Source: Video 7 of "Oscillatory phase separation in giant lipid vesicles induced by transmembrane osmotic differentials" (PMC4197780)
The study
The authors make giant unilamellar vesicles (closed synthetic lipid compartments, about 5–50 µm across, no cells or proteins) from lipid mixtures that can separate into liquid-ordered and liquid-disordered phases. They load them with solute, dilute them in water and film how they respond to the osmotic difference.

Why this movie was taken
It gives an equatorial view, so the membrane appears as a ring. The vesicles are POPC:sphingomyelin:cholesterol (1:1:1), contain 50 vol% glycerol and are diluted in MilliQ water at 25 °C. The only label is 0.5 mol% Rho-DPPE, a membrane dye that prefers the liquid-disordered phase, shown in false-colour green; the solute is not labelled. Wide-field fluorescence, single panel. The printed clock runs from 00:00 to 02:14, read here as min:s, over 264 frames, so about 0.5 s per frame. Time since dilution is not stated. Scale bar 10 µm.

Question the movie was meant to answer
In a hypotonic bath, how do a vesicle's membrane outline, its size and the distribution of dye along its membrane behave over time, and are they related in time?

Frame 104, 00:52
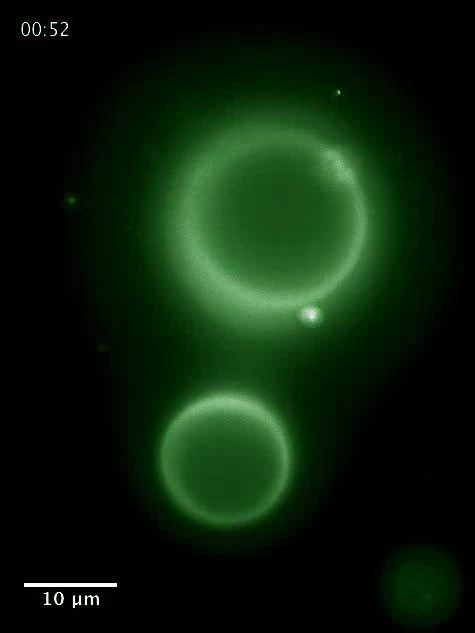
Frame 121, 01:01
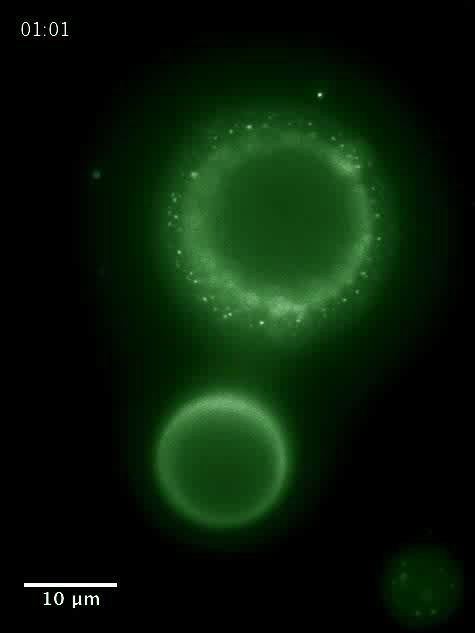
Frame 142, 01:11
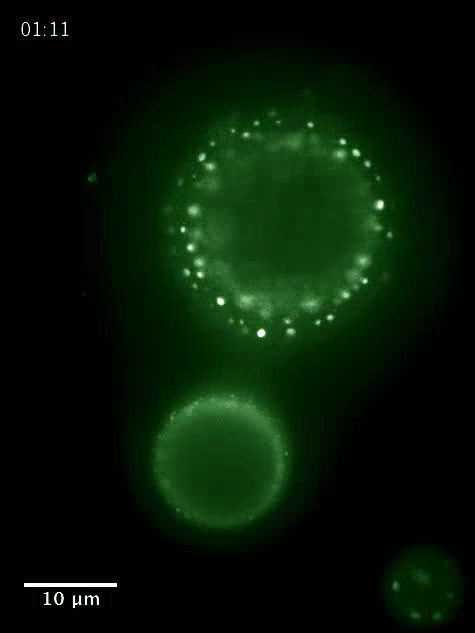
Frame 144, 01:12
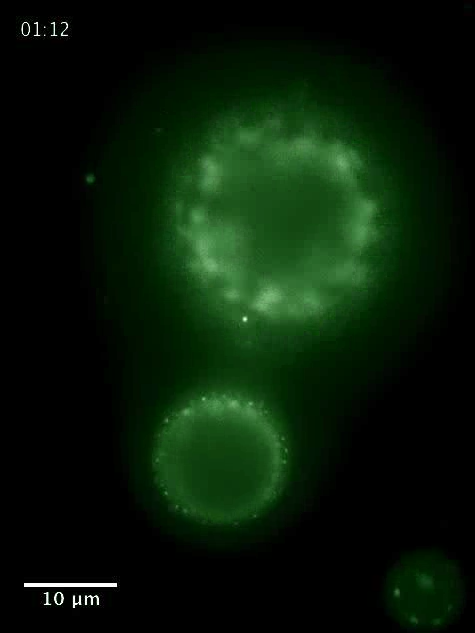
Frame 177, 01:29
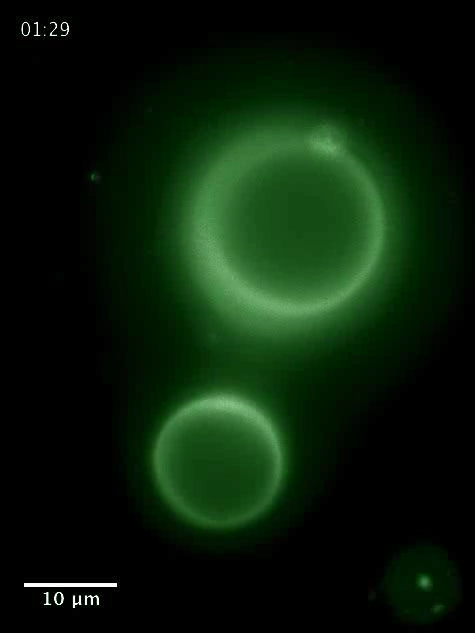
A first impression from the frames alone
The pore is darker and sharper than a simple one-sided hole in a wide-field image should be. In frame 143 the opening is nearly black, apparently darker than the vesicle interior and than the halo just outside the rim, and its edge is crisp although much of the rim is blurred. It is oval, about 7-8 by 5-6 µm, with the long axis along the rim, as a circular pore seen obliquely would be. Wide-field light from the opposite membrane and from the defocused rim should partly fill such a hole. The strong darkness may mean most local signal came from the missing patch, or that escaping glycerol-rich solution, with its higher refractive index, deflects light there. An opaque object passing for one frame is also possible. This matters because it is the only direct pore evidence in the movie.

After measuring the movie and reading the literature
Dark oval is the already reported pore
A nearly black oval seen in one frame on one bursting lipid vesicle is the membrane pore the authors already show; a simple optical model gives most but not all of its darkness, and this processed video cannot tell why.

When a water-swollen vesicle bursts, a hole opens in its membrane, some solute leaves and the hole reseals. In one frame of this movie, 143, the larger vesicle shows a nearly black oval on its rim. It is one event: no pore is visible at the other four bursts examined. The question was whether it is too dark and sharp for a simple hole.

The decisive tests, with transmitted light, raw camera data and an index-matched bath, could not be run, and the model test I could run came out partly against the simple reading.

The darkness is real. The oval reads 18 on the display scale, the vesicle centre 62 and the halo beside it 25-30, with background clipped to zero. The rest of the field does not dim. The sharpness is partial: 7 of 12 edge rays are under 2 µm wide, but the 4 outer rays are 3-4 µm wide. That suits a hole whose inner part is near focus. Sizes follow the movie's scale bar; the figure's bar implies about half of that.

I ray-traced a dyed sphere with one cap removed. Taking away the nearby membrane produces most of the darkening, from above 100 to 32-46 in the best fits and 28 at the darkest, but not 19, and the fitted pores are too wide. A higher interior index gave mixed results: slightly better pore-free profiles and, for smaller pores, a slightly darker core, but no darker best fit. So some bending of light by glycerol is not excluded. Neither are display mapping, background clipping or image processing, all unknown here.

The most useful comparison is Figure 5, from one other vesicle holding 200 mM sucrose, whose index is close to water. By eye, its pore is dark and sharp in two panels and faint and blurred in two others. That suggests focus matters and that glycerol is not required for a dark pore. It rests on one vesicle and was not measured.

An opaque object is unlikely, because nothing is seen in adjacent frames and the event coincides with domain dispersal. The authors show this same event, arrowed as pore formation, and describe such pores in the text, without discussing brightness. None of five other movies gave a recognised match, though that search was weak.

What is seen is a pore already in print. What is untested is why it is about twofold darker than a simple model.

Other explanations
1. Bending of light by glycerol-rich solution: about 20% as a contributor, 5% as main cause. For: the plain model is too bright; pore-free profiles fit slightly better with a higher interior index (rms 3.1 at 1.39 against 5.5 at 1.33; 3.6 at 1.37 against 4.4, linear display); with pores limited to half-angle 22 degrees, index 1.37 gives a slightly darker core (40 against 44, linear), and in one of three settings at 1.39 the minimum fell to 31-33. Against: best-fit cores were no darker at 1.37 (39 against 36); other 1.39 settings gave 41-52; dark pores occur in one sucrose vesicle, whose index is close to water (established knowledge). A jet is untested.
2. Image processing such as deconvolution or contrast rescaling deepening the hole: about 35% as a contributor. The instrument is a wide-field deconvolution system; strong halos suggest this movie was not deconvolved (inference), but I could not establish it.
3. Opaque object passing for one frame: about 3%. Against: none in adjacent frames, coincidence with domain dispersal, similar pores in Figure 5. Not testable without transmitted light.
4. Dye-poor domain: about 1%. An 8 µm domain would have to form and vanish within about a second, whereas domains here coarsen over about 10 s.
5. Frame corruption: under 1%; the rest of the frame is continuous and the event is in the published figure.

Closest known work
PMC4197780 (source, opened) is the nearest: same event, same reading as a pore. Left over: brightness and edge numbers for 1 event, and an unexplained 1.5-2.4 fold gap from a simple model.
PMC9710609 (opened, passages read): pore size from giant vesicles after electric pulses, by phase contrast; local mixing of solutions removes contrast inside the pore. It shares the idea that refractive index affects how a pore looks; it is not a fluorescence hole.
PMC10859933 (opened, passages read): swell-burst cycles with pores inferred from cargo loss; no pore brightness in the passages read.
Other hits were judged by title and opening only.

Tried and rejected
First radial-fit attempts failed or gave no output; checks replaced them. Three display gammas and a fitted background offset did not bring the model core to 19; residuals in the pore region stayed at 11-19 display units. In a check, index 1.33 gave pore minima of 37-48. Missing flux near the pore is about 8% of the vesicle signal, more than the roughly 3-5% area of a pore that size on the sphere; I did not use it because the vesicle brightens by about 20% in frame 144, but it too goes against the plain model. Figure pixels could only be viewed, not measured.

